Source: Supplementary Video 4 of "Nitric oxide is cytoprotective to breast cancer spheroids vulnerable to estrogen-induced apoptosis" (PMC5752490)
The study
The authors grow small 3D clusters (spheroids) of the human breast cancer line MCF7, before or after estrogen (E2) treatment, in arrays of hydrogel microchambers, and test how added nitric oxide (NO) affects them.

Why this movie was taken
It is part of a spheroid invasion assay. Two-day spheroids, here from cells not treated with E2, were embedded in type I rat tail collagen in the array, covered with an agarose layer, and cultured with the NO donor DETA/NO at 1 µM (about 1 nM steady-state NO). The companion movies show spheroids without donor and E2-treated spheroids. Bright field, no fluorescent marker; the same field of several spheroids is followed. The series covers 18 h; the frame interval is not stated. The printed scale bar is 100 pixels, with no micrometre value given.

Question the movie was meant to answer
How do the shape and position of each spheroid in collagen compare over time when the NO donor is present?

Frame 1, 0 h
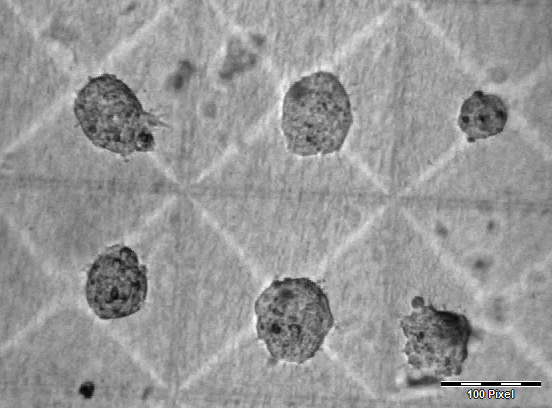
Each of these six spheroids is a small tissue of MCF7 cells, a luminal, estrogen-receptor-positive breast cancer line that in other work stays epithelial, its cells held together by E-cadherin junctions linked to cortical actin. Contractile tension along the outer cells tends to round such a cluster. Type I collagen offers the opposite option: cells can grip its fibres through integrins, extend protrusions and pull, so shape and position reflect the balance between cell-cell cohesion and matrix traction. The experiment asks whether a slow, roughly 1 nM supply of NO from DETA/NO shifts that balance in cells not primed with E2. At such doses NO probably acts as a signal, for example through guanylate cyclase and cGMP, rather than as a poison.

At the start, cohesion dominates. Most spheroids are compact and round to oval, with closed borders and individual cells hard to resolve. They are not identical: one oval spheroid already has fine spikes beside a bulging cell at one edge, possibly early protrusions gripping collagen, and another is ragged and lobed, with a round cell perched on its rim, so it may be loosely compacted or shedding cells. No invading strands are evident, and a single frame cannot reveal movement or any effect of NO.

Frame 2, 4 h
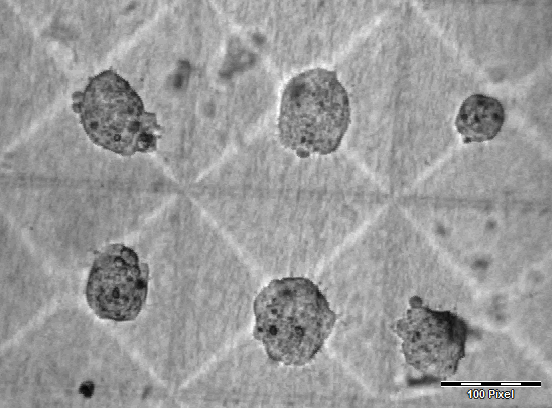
The spheroids stay cohesive and in place over these four hours, while their outer cells rearrange. The large spheroid beside the ragged one changes from nearly round to more angular, pushing a blunt point toward that neighbour. This is probably surface cells protruding against the collagen, although uneven tension in the cortex could produce the same corner.

Rounded bulges appear on the oval spheroid, opposite its spikes, and at the lower margin of its large neighbour. They could be loosely attached, dividing or dying cells, or large blebs; bright field cannot separate these. The oval spheroid's long spikes have given way to a shorter, blunter projection, so that early protrusion was not sustained as an invading strand. The smallest spheroid loses one of its two bumps without shrinking, so that cell was probably drawn into the surface rather than the whole cluster compacting.

The ragged spheroid keeps its perched round cell, so shedding is not supported so far. Cohesion still outweighs matrix traction, but without the donor-free companion none of this can be assigned to NO.

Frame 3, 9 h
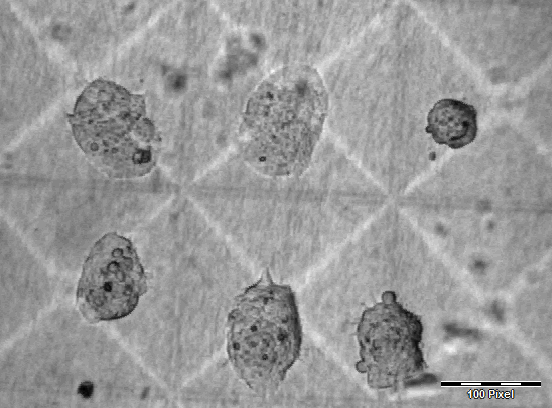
The spheroids now begin to engage the matrix, and cohesion no longer simply keeps them round. The upper middle spheroid spreads to about 1.7 times its earlier area and gains a thin, pale margin, probably outer cells flattening into lamellae on collagen or the chamber floor. The oval spheroid gains a similar margin, widest on the side facing its lower neighbour; the dark cell that bulged beside its early spikes now lies on that side. The lower neighbour also gains a margin. The large lower spheroid lengthens, with sharp spikes at one end and a frayed other end, which suggests traction along an axis; its earlier blunt point is gone. The smallest stays compact, though a particle beside it may be shed material. The ragged one keeps its perched cell and gains another bulge.

Four spheroids also shift toward the oval pair, farthest for the ragged one, by over half its own width; the pair itself hardly shifts that way and the chamber grid stays put. This rules out stage drift. The collagen layer may be contracting or sliding, perhaps pulled by the cells, though collective migration could contribute. No cells leave as invading strands, and NO's contribution remains untested here.

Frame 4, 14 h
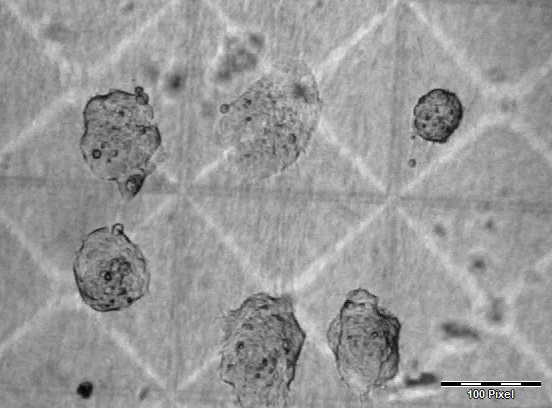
Traction is now changing both shape and position, though the spheroids still behave as cohesive tissues. The upper middle spheroid keeps spreading, becoming wider and so thin that its contrast fades, as expected if cell-substrate adhesion is overcoming the tension that rounds it. On the ragged spheroid, the perched cell and side bulge give way to thin, translucent lobes. This suggests that rounded cells flattened or rejoined the sheet, which weakens the shedding idea. The large lower spheroid loses its spike, frays at its far end and corners toward the ragged one.

The oval spheroid extends a tapered, translucent tip toward its lower neighbour, the nearest thing yet to invasion, but it remains attached. The tip holds the dark cell that bulged from its rim at the start, which may lead the protrusion or simply ride on it. The neighbour becomes rounder while slightly enlarging, carries a round cell on the facing rim and shifts toward the tip, so the gap between them roughly halves.

The ragged, smallest and upper middle spheroids continue in their earlier direction more slowly, while the large one nearly stops moving sideways. Continued sliding or contraction of collagen fits this, with local pulling between the oval pair, although collective migration is possible. NO's role still needs the donor-free comparison.

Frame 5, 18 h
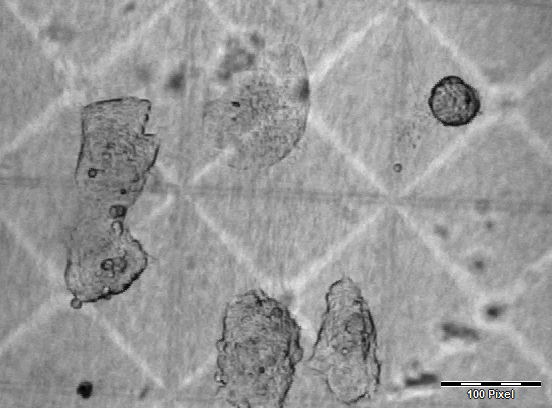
One pair of neighbouring spheroids now joins into a larger tissue. The oval spheroid and its lower neighbour, separate at 14 h, are linked by a thin sheet where the tapered tip had pointed. Two rounded bodies meet along its edge: the oval spheroid's dark cell, apparently carried there by the advancing margin, and a round cell like the one on the neighbour's facing rim. This suggests that the protrusion began collective spreading rather than single-cell invasion. New E-cadherin contacts probably hold the bridge, though overlap in depth is possible. Both partners flatten, and the oval one gains long, taut edges, perhaps tensioned by actomyosin.

The ragged spheroid elongates and shifts toward its large neighbour, sending out a pointed, translucent edge that nearly reaches it. The large one loses its facing corner and gains bulges along its sides. The upper middle spheroid stays thin and spread, with little further enlargement.

The smallest spheroid instead rounds into a smooth ball and moves outward, leaving fine particles behind, while the ragged and upper middle ones keep their earlier direction. Uniform contraction of the whole collagen field would not do this; loss of a local attachment or local sliding fits better. The differing outcomes under one treatment make NO's effect impossible to judge without the companion movies.

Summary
MCF7 spheroids balance cell-cell cohesion and cortical tension, which round the cluster, against adhesion and traction, which spread or pull it. At 0 h most of the six spheroids are compact, one is ragged and one has short-lived spikes. By 4 h their margins have rearranged, with little displacement. By 9 h traction is gaining: the upper middle spheroid spreads with a thin margin, the large lower one elongates with a spike, and four have shifted toward the oval pair. By 14 h the upper middle spheroid is very thin, the ragged one has smooth lobes in place of its perched cell, and the oval one extends a tapered tip toward its approaching neighbour. By 18 h a thin sheet links those two, the ragged spheroid is elongated and nearly touches the large one, and the smallest remains a ball. The tissues move and spread mainly as collectives, probably through retained E-cadherin junctions; I saw no clear single-cell invasion.

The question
The movie answers this partly. Under the presumed 1 µM donor, shape and position change little from 0 to 4 h, then diverge by 9 h. The upper middle spheroid reaches about 1.9 times its initial projected area; the large lower one reaches at least 1.6 times, though it runs out of the imaged field from 14 h; the ragged one elongates and reaches 1.5 times; the oval one and its lower neighbour flatten and join; the smallest gains only about a tenth and stays round. The ragged spheroid travels farthest, about 1.3 times its own width by 18 h (roughly 0.14 mm if the magnification matches the companion movie with the same chamber spacing), while the chamber grid stays fixed. The smallest moves inward by 14 h and partly back by 18 h.

The three other collagen movies also show cohesive spheroids spreading and protruding, but their spheroids travel less than the farthest movers here, none becomes as thin as the upper middle one and none joins a neighbour. This is one field each, and neither their treatments nor their exact time points are marked, so the difference cannot be assigned to NO. In other work, control MCF7 spheroids laid on fibrillar collagen I spread three- to four-fold in 24 h (PMC11696905), so spreading by itself does not need a donor.

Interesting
1. The smallest spheroid reverses direction between 14 and 18 h, while a particle near it keeps moving inward. It may have lost an attachment and recoiled, or migrated against sliding collagen. Confidence: high for the motion, low for the cause. Test: beads in the collagen, reflection imaging of fibres and myosin inhibition.

2. The dark cell bulging from the oval spheroid's rim at 0 h appears in the margin facing the neighbour at 9 h, in the tapered tip at 14 h and beside the bridge at 18 h. It could be a leader cell, or a rounded, perhaps dying, passenger on a sheet guided by collagen aligned between the two spheroids. Confidence: moderate for the sequence, since the frames are hours apart, and low for the mechanism, since overlap in depth is possible. Test: differently labelled spheroids, a viability dye, confocal stacks and E-cadherin blockade.

3. The smallest spheroid alone hardly spreads, while others thin dramatically. Size, weak integrin adhesion or depth above the chamber floor could explain this. Confidence: high for the difference, low for its cause from one small spheroid. Test: size-sorted spheroids at measured depths, with viability dyes and integrin blockade.

